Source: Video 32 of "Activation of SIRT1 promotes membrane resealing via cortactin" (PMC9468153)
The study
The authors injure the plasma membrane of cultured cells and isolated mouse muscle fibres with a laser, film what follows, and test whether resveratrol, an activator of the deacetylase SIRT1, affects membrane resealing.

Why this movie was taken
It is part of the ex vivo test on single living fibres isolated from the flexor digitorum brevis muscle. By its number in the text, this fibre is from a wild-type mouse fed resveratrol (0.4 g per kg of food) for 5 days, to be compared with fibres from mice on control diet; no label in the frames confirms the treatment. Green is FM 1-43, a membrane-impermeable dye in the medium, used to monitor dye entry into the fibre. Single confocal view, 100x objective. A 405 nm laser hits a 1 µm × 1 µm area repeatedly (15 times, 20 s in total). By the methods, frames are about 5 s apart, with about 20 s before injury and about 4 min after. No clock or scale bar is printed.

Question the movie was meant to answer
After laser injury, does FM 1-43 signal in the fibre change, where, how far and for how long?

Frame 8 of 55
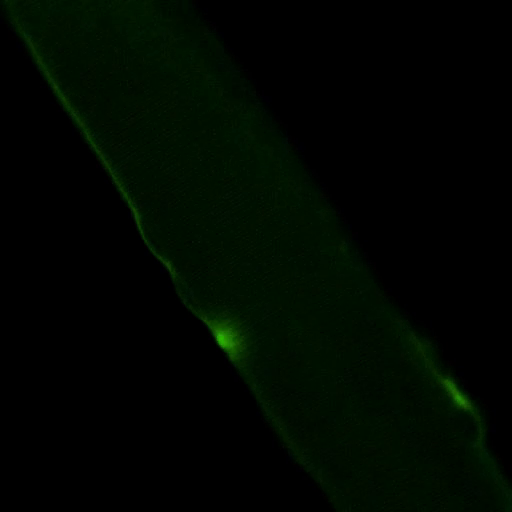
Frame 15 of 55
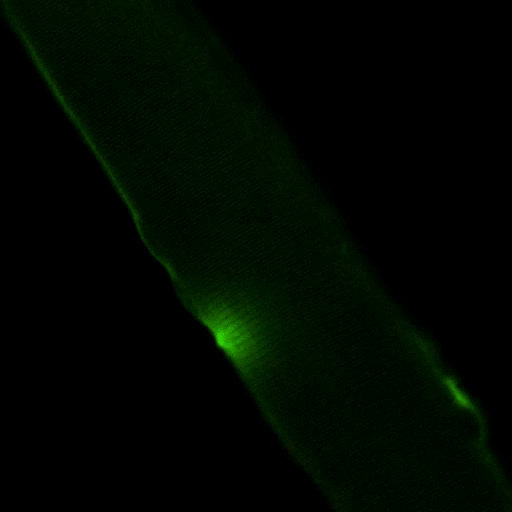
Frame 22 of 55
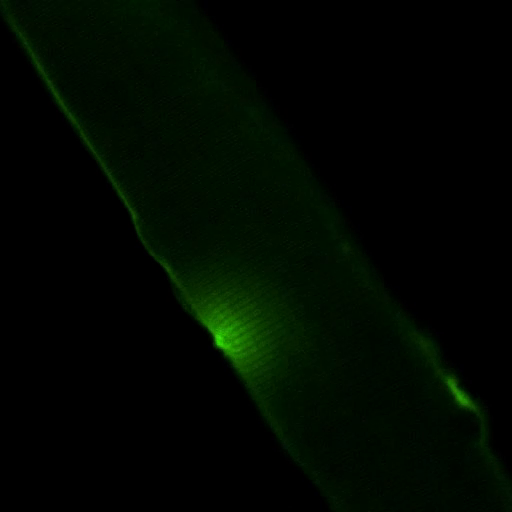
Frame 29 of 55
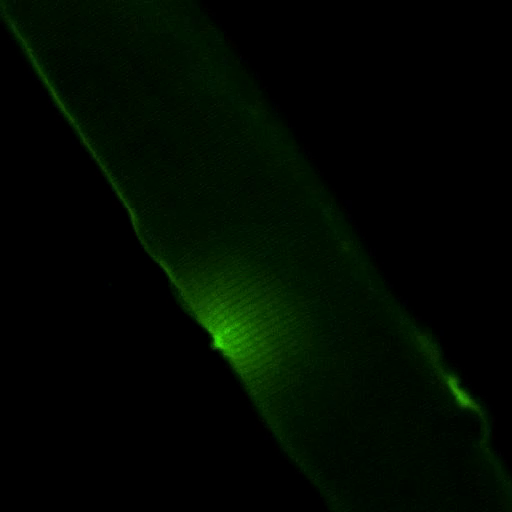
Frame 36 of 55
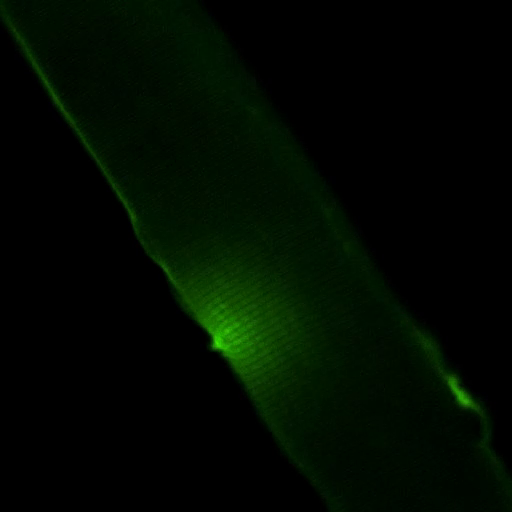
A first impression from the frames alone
Dye spread follows square-root-of-time kinetics, so the falling uptake rate does not require the wound to narrow. The notes place the faint front at about one third of fibre width by frame 15 (about 45 s after entry), nearly half by frame 22 (about 80 s), half by frame 29 (about 115 s) and three quarters by frame 55 (about 245 s). Scaling one third by the square root of time predicts about 0.44, 0.53 and 0.78, close to what was read by eye. Diffusion theory for a constant point leak into a thick body predicts a near-source signal that becomes steady and a single-plane total that rises as the square root of time. A steady focus with decelerating gain is what the frames show. The noted rates (about 0.9, 0.8, 0.67 and 0.5 of the first interval) fall more slowly than this simple model predicts for a constant leak. Inference: there is no kinetic evidence of even partial resealing here, and single-plane FM 1-43 curves can look like gradual closure when the hole has not changed. Fibre thickness, dye binding and eye-read fronts limit the precision.

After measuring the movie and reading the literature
Dye keeps entering the wounded muscle fibre
In the one muscle fibre that could be tested well, dye spreads from a laser wound as simple diffusion would while its total keeps rising almost in a straight line, so closure in the first two minutes does not fit, but a slow partial narrowing does.

A muscle fibre was wounded by laser in medium with FM 1-43, a dye that brightens on membrane. The first reader proposed that the stain spreads as the square root of time, that uptake slows for this reason alone, and that nothing shows even partial resealing. The decisive test, a second dye added late, is missing, so hole size stays an inference.

The spreading law is real. With drift and the fibre's background corrected, contours advance with exponents of about 0.43-0.50 and reach 0.37, 0.48, 0.56 and 0.82 of fibre width at frames 15, 22, 29 and 55. The one other fibre opened, on control diet, is similar but has a saturated focus. This law alone does not prove an unchanged hole, since simulated slow decay gives nearly the same exponents.

The slowing is not a property of the whole plane. The total rises nearly linearly, exponent 0.94 with background scaled and above 1 without, because the fibre's general signal first falls about 12% and then recovers. Only regions near the wound slow strongly, as dye spreads beyond them. The paper's mean curves are also nearly straight. A square-root total from a point leak in a thick body therefore fails, while the broader idea that local slowing need not mean closure survives.

Diffusion models were then compared. In this fibre closure at 60 or 120 s fits much worse than a constant source (9.61 and 6.70 against 3.85 in-plane), across background treatments, wound depths and display gamma. Evidence against later closure is weaker: with the focus masked, closure at 180 s is nearly as good as constant (3.16 against 2.96), and closure at 220 s is allowed. In the control fibre the ordering is the same but slight once its saturated focus is left out (6.89 for closure at 60 s against 6.17).

Absence of partial resealing is not shown. In-plane, a source decaying over 200-500 s fits best, and the focus dims 13%. In thicker geometries that preference shrinks or reverses. Wound depth, bleaching and binding are unknown.

The general points are known: another group scores a plateau as repair and continued rise as failure, and diffusion modelling has timed hole closure from calcium. Supplement pages viewed show no fibre data. What remains new is a spatial test in one fibre, weakly repeated in one more. It is a modest caution about reading uptake as closure, and says nothing about the drug.

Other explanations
1. Slow partial narrowing, tau about 200-500 s. FOR: best in-plane fit, focal dimming, free source falling to 0.44 of its maximum. AGAINST: half-width layer only marginally prefers 500 s to constant (4.09 versus 4.23), full-width layer prefers constant (5.50 versus 6.19); dimming may be bleaching, binding or pucker of the wound edge. In Video 31 constant and 500 s are within about 0.2 in most in-plane fits. About 45%.
2. Closure between about 2 and 4 min. FOR: off at 220 s equals or beats constant in-plane (3.65 versus 3.85), off at 180 s nearly matches outside 30 px. AGAINST: total still climbing, focus not collapsing. About 15-20%.
3. Closure within 2 min then redistribution. AGAINST: misfit about 1.6 to 3 times worse for constant-source comparison, in this fibre; about 5%. Weakly tested in Video 31.
4. Display or background artefact. Drift about 2 px, no saturation, negligible pre-injury bleaching, gamma does not change the main result. Background decides whether the whole-plane rate rises or falls mildly. About 5% that it overturns the main result.
5. Uptake across intact membrane elsewhere. Far signal recovers to 1.09, so it may add to the late total; cannot explain the wound-centred gradient.
Shares overlap.

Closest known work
Nearest: PMC7432481 (passages opened): same FM1-43 laser assay in myoblasts and myofibres; plateau = successful repair, unabated rise = failure. By that rule this fibre did not reseal while filmed. Differs: no spatial source fit in the passages read.
PMC7895973 (passages opened): 2D diffusion through a laser hole with a closure time, calcium probe, MCF7 cells, closure about 5-7 s. Same idea, different probe, cell and timescale.
PMC6594621 (passages opened): same group's C2C12 assay, uptake read as resealing.
PMC3776555 (opened): search terms not matched.
PMC5861730, PMC5428338 (search abstracts only): small-molecule transport after electropermeabilisation.
Left as new: only the spatial comparison of open, decaying and closed sources for FM 1-43 in one fibre, weakly repeated in a second.

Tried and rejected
Square-root whole-plane total: rejected (0.94 scaled, 1.2-1.5 raw). Point leak in a thick body: worst constant-source fits (5.2-5.8 versus 3.2 in-plane). Closure by 2 min and tau 30-60 s: rejected in this fibre. Rising source: 8.0 in-plane, rejected. Constant versus slow decay: not resolved. My earlier wording 'at least three minutes' was narrowed after the masked fit and the added Video 31 fits. Plateau check on real data: near-wound rise in Video 33 levels at 20.5, 21.5, 21.6, 21.4, 21.2 from frames 29 to 55, so the format can show a plateau, though dye filling a small cell could also cause it. The Video 29 peak was placed at the image edge, so that curve is unreliable. No diffusion coefficient given: no scale bar. Timing after the laser uncertain by up to about 15 s.

